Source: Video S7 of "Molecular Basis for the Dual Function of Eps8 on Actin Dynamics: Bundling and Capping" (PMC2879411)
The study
The authors divide the C-terminal actin-binding region of Eps8 (mouse residues 648–821, predicted helices H1 to H5) into fragments and point mutants, and test what each does to actin in purified systems, in cells and in C. elegans.

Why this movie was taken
It is one of a set of cell-free bead assays that differ in the protein added. Polystyrene beads 2 µm across, coated with N-WASP (which activates the Arp2/3 complex), are placed in a medium of purified F-actin, ADF, profilin and Arp2/3 complex. Here the added protein is the Eps8 H1–H2 fragment (2 µM in the matching figure). There are no cells. Single panel, phase contrast, 20× objective, no fluorescent marker; contrast comes from differences in optical density. Reactions were incubated at least 30 min before recording. The movie is stated to cover 20 min, with images every 30 s, but the file has more frames than that implies, so the frame interval is uncertain. No clock or scale bar is printed.

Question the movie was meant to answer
How do the bead and the material around it behave over time when H1–H2 is the added protein?

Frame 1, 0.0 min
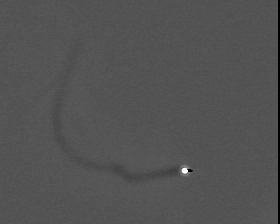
This is a cell-free version of the actin propulsion that drives lamellipodia and pathogens such as *Listeria*. N-WASP on the bead activates Arp2/3, which branches new filaments whose barbed ends grow against the bead surface and push it. ADF disassembles older filaments, and profilin funnels the released subunits back to barbed ends. From other reconstitutions, sustained motility also needs a barbed-end capper: without one, free ends throughout the medium consume the monomer and growth is not confined to the bead. No conventional capper is listed here, so the test is probably whether H1–H2 can fill that role.

The bead has already broken symmetry and built a single actin comet tail, as expected after at least 30 min of incubation. The dense network extends from one side of the bead only, with no obvious actin cloud around it (the black mark beside the bead is an imaging artefact, since it lies on the same side of beads in other movies of the set whatever their heading). The tail is nearly forty bead diameters long, roughly 75 µm, and its bends probably record changes in the bead's heading. It is most optically dense nearer the bead and fades toward the far end, consistent with new assembly at the surface and ADF-driven loss of older actin. One frame implies past propulsion but cannot show that the bead is still moving.

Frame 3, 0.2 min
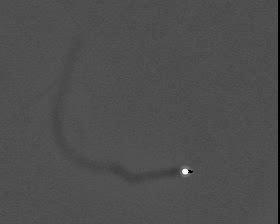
The bead and its comet tail show no resolvable propulsion over this short interval. The bead ends up a small fraction of its diameter from where it began, but the kink in the nearby tail moves by about the same amount. The stretch of actin between them has therefore not measurably lengthened, and drift of the field or of the whole tail explains the shift at least as well as new growth.

This does not show that assembly has stopped. In comparable reconstitutions with a conventional capper, beads advance at around a micrometre or two per minute, so only a few tenths of a micrometre would be expected here, and the uncertain frame interval makes even that estimate loose. The tail keeps its shape and stays densest near the bead, with no new actin cloud, so the network remains polarised and coherent. Any ADF-driven loss at the old end is too slow to detect here.

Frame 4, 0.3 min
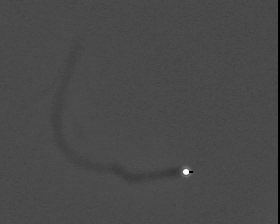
The bead may be inching forward on its comet tail, but the evidence is still marginal. It lies about a tenth of its diameter farther from the tail, along the tail's axis, while the nearby kink does not appear to have moved forward with it. That is the geometry expected if Arp2/3-branched filaments are adding subunits at the N-WASP surface and pushing the bead away from older actin, whereas drift would carry both together. The kink's edges are diffuse, however, and the shift is about as small as the one attributed to drift last time, so sustained propulsion is not yet shown.

The tail keeps its bends and remains densest near the bead, with no second tail or surrounding cloud. The overall dimming and grainier background make its fainter old end unsuitable for judging ADF-driven disassembly. Whether H1–H2 supports continuing motility depends on this small separation accumulating over time.

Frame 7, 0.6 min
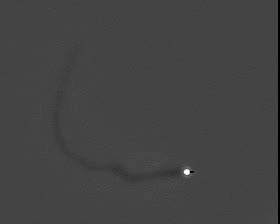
The bead again shifts away from its comet tail, by roughly 0.15 of its diameter. That fits slow propulsion by Arp2/3-branched filaments elongating at the N-WASP surface. The nearby bend does not move forward with it, so the small gains are now accumulating: since the start the bead has drawn away from the bend by about a third of its diameter, clearly more than the field jitters in that direction. Propulsion is therefore likely, though the distance is still too short for a reliable speed.

The tail offers a longer record. If its length reflects the bead's path, at nearly forty bead diameters (about 75 µm), and the bead started soon after mixing, its average speed was up to about 2.5 µm per minute, or less after a longer incubation.

The tail keeps its shape, with its densest actin next to the bead. The older end looks thinner and shorter, but the image became smoother at the same time, so ADF-driven loss cannot be inferred.

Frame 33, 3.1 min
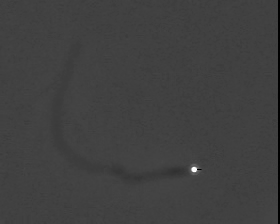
The bead is now clearly propelling itself. Arp2/3-branched filaments are probably elongating at its N-WASP surface, and the heavier, stationary tail gives them something to push against. The bead advances in small, similar steps with no obvious stall or hop, totalling a little over one bead diameter, while the nearby bend and the far end stay nearly in place. The tail has therefore lengthened at the bead. Drift would have carried everything together, so this confirms the hints at 0.3 and 0.6 min.

That is roughly 2 to 2.5 µm, or about 1 µm per minute on the nominal clock, which is in the range of capper-supported motility. The reaction with H1–H2 thus sustains polarised assembly well after mixing, consistent with barbed-end capping. Motion alone does not show that H1–H2 caps; that needs the no-capper comparison.

The old end persists, so any ADF-driven loss remains undetectable here. The densest actin now appears slightly behind the bead, perhaps marking earlier growth, although the bead's phase halo obscures the newest network.

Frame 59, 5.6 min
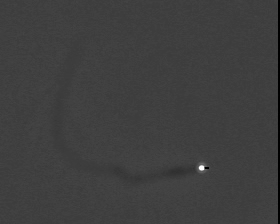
The bead keeps propelling itself at nearly the same pace, so actin assembly at its N-WASP surface is still supplied with monomer and still polarised. It advances about 1.2 bead diameters in even steps with no visible stall, again roughly 1 µm per minute on the nominal clock, and holds an almost straight course.

The dense patch of tail noted at 3.1 min now acts as a natural landmark. It stays put with the nearby bend while the bead draws away, so the added length lies between patch and bead. This shows insertion at the bead surface and little sliding of the older network. Extrapolating the speed backward, the patch was probably laid down shortly before recording began. The newer tail looks thinner and less dense, perhaps because fewer branched filaments are made per micrometre travelled, though the phase halo hides its youngest part.

The bend has paled by roughly 15% over this interval and the oldest arm slightly, while the dense patch has not. Slow loss of older actin, as ADF would cause, is therefore possible, but the change is still small beside the fluctuations in contrast.

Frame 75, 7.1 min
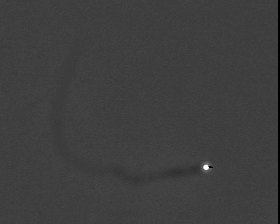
The bead keeps propelling itself at an almost unchanged speed, so N-WASP-activated Arp2/3 is probably still renewing the branched network at its surface. It advances about 0.7 of its diameter, roughly 1.4 µm or 0.9 µm per minute on the nominal clock, in even steps along the tail's axis. The dense patch and the bend behind it stay in place, so the network still lengthens at the bead rather than being dragged along. A speed this steady suggests that monomer supply and load are nearly balanced, with recycling by ADF and profilin as a likely source, though the existing pool could also suffice over so short a time.

The tail just behind the bead now looks nearly as dense as the patch. This weakens my suggestion at 5.6 min that less actin was being laid down per micrometre; the bead's halo probably hid some of it. The dark mark ahead moves with the bead and changes shape, as the imaging artefact does, and is no evidence of actin there.

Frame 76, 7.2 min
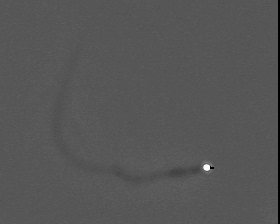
The bead shows no event beyond its ongoing slow propulsion. It lies about a tenth of its diameter farther along its course, roughly what about 0.9 µm per minute predicts for so short a time. The shift is no larger than frame-to-frame jitter, though, so it cannot count as independent evidence of growth at the N-WASP surface.

The image is brighter and sharper, so the tail's apparent darkening is not new actin. The better contrast does show that the youngest tail may be uneven: the dense patch, a slightly paler stretch, then another dense segment just behind the bead. If real, this supports the 7.1 min view that actin deposition has not steadily declined, and suggests mild fluctuations in Arp2/3 branching or packing as the bead advanced at nearly constant speed. A small focus change could also produce it.

This frame is about as bright as the first, so the two can be compared fairly. The bend has lost about a quarter of its contrast since 0.0 min and the oldest arm about a third at its thickest part, although the arm is still traceable along the same curve. That fits gradual actin loss along the older tail, as ADF would cause, without its far end retreating.

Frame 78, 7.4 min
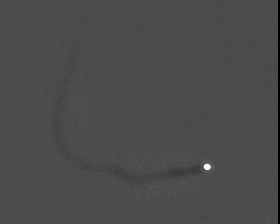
The bead keeps its polarised comet tail but shows no resolvable extra propulsion, as expected when steady assembly near 0.9 µm per minute would add only a tenth or two of a micrometre. Its shift of about a tenth of a diameter is partly sideways and within jitter, so it indicates neither a stall nor a turn.

The paler stretch between the two dense tail segments persists although illumination and sharpness changed. This modestly strengthens the 7.2 min idea that Arp2/3 branching or filament packing varied as the bead advanced, though phase optics could still contribute.

The oldest arm can be traced along its full curve. The actin there is long-lived, but it has thinned since the start rather than merely losing contrast: any ADF-driven loss is gradual and spread along the arm, too slow to show over this interval.

The dark mark ahead of the bead vanishes abruptly while bead and tail stay intact, as expected of an imaging artefact.

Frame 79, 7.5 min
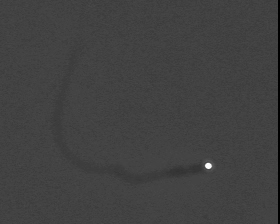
The bead shifts by about a quarter of its diameter, part drift and part forward motion. The dense patch moves sideways with it by nearly as much, so the sideways component is mainly drift. The forward component, almost 0.2 of a diameter, is not shared: the bend does not advance and the patch hardly does. The bead has therefore drawn slightly away from its older tail, as filaments elongating at the N-WASP surface would make it do. The gain, about 0.3 µm, is larger than the 0.1 µm or so expected at 0.9 µm per minute, but the image also dimmed, so one such step is not evidence of acceleration.

The tail moves without visible bending or breaking, and the old arm remains traceable, with no loss resolvable over so short a time. The paler stretch between the dense segments is fainter in this softer, darker image, leaving uneven Arp2/3 branching as only a tentative explanation.

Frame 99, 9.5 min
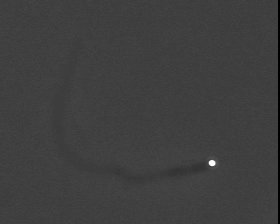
The bead is still propelled by actin assembly at its N-WASP surface, and its course may be starting to curve gently. It advances about 0.75 of its diameter in small steps while the dense patch and nearby bend stay nearly in place, so new network is again being inserted between patch and bead. That is roughly 0.8 µm per minute on the nominal clock, close to the earlier 0.9 within jitter, so it does not show slowing.

The bead's path now slants away from the tail's axis, toward the side where the old arm lies, and the youngest tail appears to angle the same way. Uneven filament growth or attachment around the bead's rear could turn it like this, though residual drift could exaggerate the angle.

The dense segment just behind the bead extends with its advance, supporting sustained deposition. The dense patch and the bend behind it have each paled by about 15% since 7.1 min, while the youngest segment stays dense. A general loss of contrast would have dimmed all three, so older actin is probably being lost, most likely through ADF.

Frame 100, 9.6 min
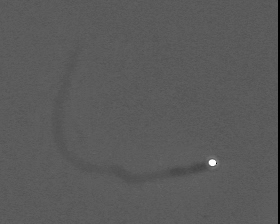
The bead shows no resolvable propulsion beyond its steady polarised growth. It shifts by less than a tenth of its diameter, about what assembly at 0.8 to 0.9 µm per minute would add at the N-WASP surface, but also within jitter, so neither a stall nor a change in speed can be read from it.

The tail gives more information in this brighter image. The old arm can again be followed along its whole curve, so its especially faint look at 9.5 min was partly low contrast. Compared with the equally bright frame at 7.2 min, the arm and the bend are little changed but the dense patch has lost about 15% of its contrast, so actin laid down more recently is now thinning too. The narrow paler gap between the dense patch and the youngest segment is also visible again, which keeps uneven Arp2/3 branching or packing plausible. The youngest tail still slants slightly toward the old arm's side, consistent with the gentle turn suggested earlier but not advancing it.

The dark spot reappearing at the bead's front edge fits the imaging artefact already inferred, not new actin.

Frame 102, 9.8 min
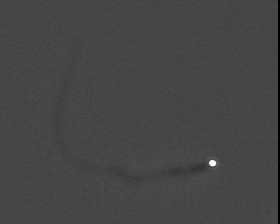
The bead shows no resolvable propulsion over this interval, as expected if filaments at its N-WASP surface are still elongating at 0.6 to 0.9 µm per minute, which would add only 0.1 to 0.2 µm. Its shift is under a tenth of a diameter and mostly sideways, away from the old arm's side, so it is probably jitter and adds nothing to the gentle turn suggested at 9.5 min.

The old arm fades abruptly, but the whole image darkens in the same step while the tail's outline stays the same. ADF-driven disassembly would more likely thin the network gradually, so this is lost contrast, and the arm can still be faintly traced. The paler gap between the two dense tail segments survives the change in illumination, which slightly favours a real variation in Arp2/3 branching or filament packing, although phase optics remain possible.

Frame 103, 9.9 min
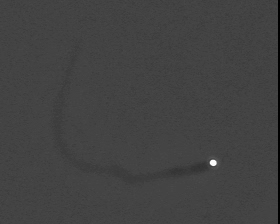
The bead shows no resolvable propulsion in this short step. It sits about a tenth of its diameter farther along its course, about what filament growth at the N-WASP surface at 0.8 to 0.9 µm per minute would add. The dense patch behind it shifts about a third as far, so part of the change is jitter.

The old arm is again traceable along its full curve, with the same shape and end point. A disassembled network would not reappear in place within seconds, so its fading at 9.8 min was not ADF-driven loss. The background is still about as dark as then, so I was wrong to tie that fading to overall darkening; faint contrast was probably lost in image processing. The oldest actin therefore persists, though this does not contradict the slow thinning seen over minutes. The slightly paler gap between the two dense segments also remains, keeping uneven Arp2/3 branching or packing possible.

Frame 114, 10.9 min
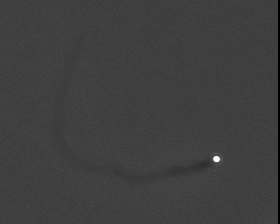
The bead is still propelled by assembly at its N-WASP surface, and the gentle turn suspected at 9.5 min now looks more convincing. Over the first part of the interval it advances along its course in small, similar steps, about 0.4 to 0.5 of its diameter by the end, or roughly 0.9 µm per minute on the nominal clock. The dense patch stays nearly in place, so new network is again inserted between patch and bead.

The last step adds a sharper sideways shift toward the old arm's side. Part of it is drift, because the tail moves slightly the same way, but the bead moves more than the patch does. The youngest tail now bends toward that side as it meets the bead, as expected if filament growth or attachment at its rear is uneven. One step that abrupt still needs confirming.

The paler gap between the dense segments remains visible. The old arm is fainter but traceable, and the dense patch and bend continue to pale while the youngest segment darkens, which fits slow loss of older actin rather than falling contrast.

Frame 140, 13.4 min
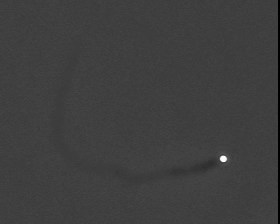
The bead keeps propelling itself, so Arp2/3-branched actin is still being inserted at its N-WASP surface. It advances about 1.1 bead diameters in small steps without a visible stall, while the dense patch holds its position along the tail. That is about 0.9 µm per minute on the nominal clock, essentially the speed of the first minutes, so monomer supply and load still appear balanced.

The abrupt sideways step at 10.9 min was part drift and part real. The tail returns to its place soon afterwards, but the bead keeps roughly a fifth of a diameter of the shift toward the old arm's side. It then advances along a nearly straight course while the youngest tail keeps its gentle curve, so the gradual turn stands but does not tighten.

The tail just behind the bead is now darker than the older patch. This need not mean more actin per micrometre travelled, because the patch itself has lost about a third of its contrast since it was freshly exposed. The bend has faded by a larger fraction, and the old arm remains faintly traceable. Older actin thus thins in place while new network is added, as ADF-driven turnover would produce.

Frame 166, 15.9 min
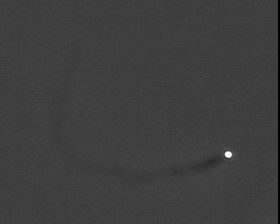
The bead keeps propelling itself by assembling branched actin at its N-WASP surface. It gains a little under one diameter relative to the dense patch, roughly 0.7 to 0.8 µm per minute on the nominal clock. That is somewhat below the 0.9 of the previous interval and so the first hint of slowing, perhaps from less available monomer or more load, but the bead clearly has not run out of actin.

The gradual turn now looks a little tighter. The bead heads more steeply toward the old arm's side while the patch stays nearly in place, and the youngest tail curves along this path. Most of the older tail curves in the same sense, so a persistent imbalance in filament growth or attachment across the bead's rear is plausible, though a single track could bend this way by chance.

The dense segment behind the bead lengthens with its advance, showing continued deposition, and the paler gap persists. The patch pales further, by about a tenth, while the youngest segment stays dark, so older actin is still being lost. The old arm remains traceable.

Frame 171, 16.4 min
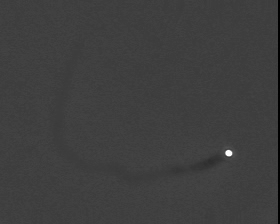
The bead shows no clearly resolved propulsion over this half minute, although filaments are probably still elongating at its N-WASP surface. At the recent 0.7 µm per minute they would add only about 0.35 µm, less than a fifth of a bead diameter. The bead shifts by about that much, but most of the shift comes in one late, sideways step toward the old arm's side. The dense patch and the bend behind it appear to move partway in the same direction, so drift accounts for much of it. The small remainder fits continued growth but is within jitter, and it cannot show a stall, a speed change or a tighter turn.

The youngest tail keeps its curve into the bead, and the paler gap remains. Its dense segment looks slightly softer, but a fall in contrast explains that better than actin loss over so short a time. The old arm is still traceable, with no demonstrable ADF-driven disassembly.

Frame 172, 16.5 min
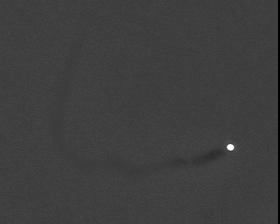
The bead and the younger part of its comet tail swing sideways together by about one bead diameter, roughly 2 to 3 µm, toward the old arm's side. This is not propulsion: the paler gap, the dense patch and the bend all move slightly farther than the bead, leaving no measurable new length between patch and bead. At about 0.7 µm per minute, filaments elongating at the N-WASP surface would add only about 0.1 µm, so neither a stall nor a tighter turn can be read from this step.

The tail does not translate as a whole. The displacement shrinks back along the tail beyond the bend and is negligible in the upright old arm, so the network flexes near the base of that arm. A shift of the stage or field would have moved everything equally. Something, perhaps a brief flow in the medium, probably pushed the freer young tail and bead while the old arm was held, possibly by sticking to the glass. The network does not break, so the aged, thinned stretch of tail still holds as one cross-linked piece.

The gap between the dense segments stands out more clearly and travels with them, as a real variation in actin density would, though phase optics remain possible.

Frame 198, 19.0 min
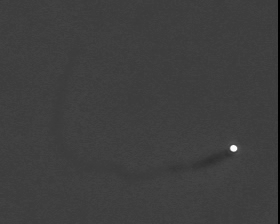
The displaced tail springs part of the way back while the bead keeps being propelled by branched actin growing at its N-WASP surface. About a third to a half of the swing at 16.5 min is undone within half a minute and the rest of the recovery is slower, leaving roughly a third of it in place. A cross-linked actin network would behave like this, elastic at first and then creeping to a new shape, though a lasting flow or a new contact with the glass could also hold it there.

Relative to the dense patch and gap, the bead gains roughly 0.8 to 1 of its diameter, about 0.6 to 0.8 µm per minute on the nominal clock. That is close to the 0.7 to 0.8 of the 15.9 min interval, so the disturbance has not stopped assembly. The youngest dense segment lengthens toward the old arm's side and now reaches the bead's rear, which supports the gradual turn, so an uneven push across the bead's rear remains plausible.

The patch and bend have each paled by about a fifth since 15.9 min, while the youngest segment stays dark and the old arm is faint but traceable. Polarised assembly with H1–H2 has therefore lasted nearly the whole recording, as a capper would allow, with slow loss of older actin alongside it.

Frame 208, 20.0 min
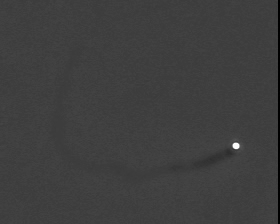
The bead is still propelled by branched actin growing at its N-WASP surface as the recording ends. It advances about 0.4 of its diameter in small steps, while the tail's bend and paler gap shift only slightly, leaving a net gain of roughly 0.3 to 0.5 of a diameter. That is about 0.8 µm per minute on the nominal clock, within the spread of recent intervals, so monomer supply has evidently not run out.

The youngest segment is dense right up to the bead's rear and keeps its gentle curve, with no stall, detachment or second tail. The old arm can still be traced to the same end point, but since the start it has lost about a third of its contrast at its thickest part and the bend about 60%; the dense patch has lost more than half of its peak. The youngest segment stayed dark meanwhile, so older actin has been lost in place, as ADF would cause, without the tail retreating from its end.

Summed over the movie, the bead gained about nine diameters, or some 18 µm. In the same set, the bead without a capper stays almost stationary among loops of actin, whereas the gelsolin bead trails a single compact tail and travels several times farther. H1–H2 thus gives capper-like motility, which fits barbed-end capping, although one bead cannot show how efficient it is.

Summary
N-WASP on the bead activates Arp2/3, which branches filaments whose growing barbed ends push the bead forward and leave a comet tail. In other reconstitutions, ADF and profilin recycle the actin, and cappers keep monomer for growth at the bead (PMC4506460). Here H1–H2 is probably that capper.

At 0.0 min the bead already had one long, bent tail, so symmetry broke earlier. Small gains added up to a third of a diameter by 0.6 min, and propulsion was clear by 3.1 min: the bead advanced while the older tail stayed put, so network was inserted at the bead. It moved in small steps at about 0.9–1 µm per minute on the nominal clock until 13.4 min and about 0.7–0.8 afterwards, gaining some nine diameters, or 18 µm. Its heading curved gently from 9.5 min. At 16.5 min the young tail and bead swung sideways by about a bead diameter while the old arm stayed put, then sprang back about two thirds of the way.

The tail stayed traceable to its end but thinned in place. By 20.0 min the bend had lost about 60% of its contrast and the dense patch more than half of its peak, while the youngest segment stayed dark, so older actin was slowly lost.

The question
The movie clearly shows how the bead behaves with H1–H2: it moves continuously, driven by polarised actin assembly, and trails a persistent but slowly thinning tail. The 0.0, 5.6, 9.5, 13.4 and 20.0 min frames show it best, because the bead draws away from the bend and the dense patch while the tail lengthens between them. No stall, detachment, second tail or surrounding actin cloud appears.

Why it moves is clearer beside the other movies of the set. Without a capper the bead hardly moves and sits among long loops of actin; with gelsolin it trails one compact tail and travels nearly four times as far as here; with H2–H5 the beads stay put beside faint strands. H1–H2 therefore behaves like a capper and H2–H5 does not, which fits capping needing H1. Mutations elsewhere reported to block Eps8 capping lie within the same C-terminal region (V689D/L693D, PMC4522647). Each condition is a single short movie, so this is support rather than proof. Absolute speed is loose: the file holds about 136 distinct images, which at 30 s each would last over an hour and cut the speed to roughly 0.3 µm per minute.

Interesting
1. The older tail pales along its length without retreating from its far end, most clearly at the bend and patch. ADF probably thins the network throughout. I am fairly confident of the loss, since frames of similar brightness (0.0, 7.2 and 9.6 min) show it, but not of its cause. Labelled actin imaged over time while ADF is varied would test this.

2. At 16.5 min the tail flexed near the base of the old arm rather than moving as a whole, and recovered only partly. The old arm may stick to the glass while the younger network stays elastic. I am fairly confident of the flexing, not of what pushed it. Tracer particles in the medium and a controlled flow would tell.

3. The tail carries a dense patch, a paler gap and a second dense segment, which travelled together in that swing. Branching or filament packing may fluctuate at nearly constant speed. I am moderately sure the gap is real, but not of its cause. Two-colour actin and Arp2/3, with speed tracked, would show whether branch density varies.

4. The bead turns gradually toward the old arm's side, in the same sense as most of the older tail. A patchy N-WASP coat could push unevenly, but chance could also curve one track. Confidence is low. Many tracks and marked bead orientation would separate these.

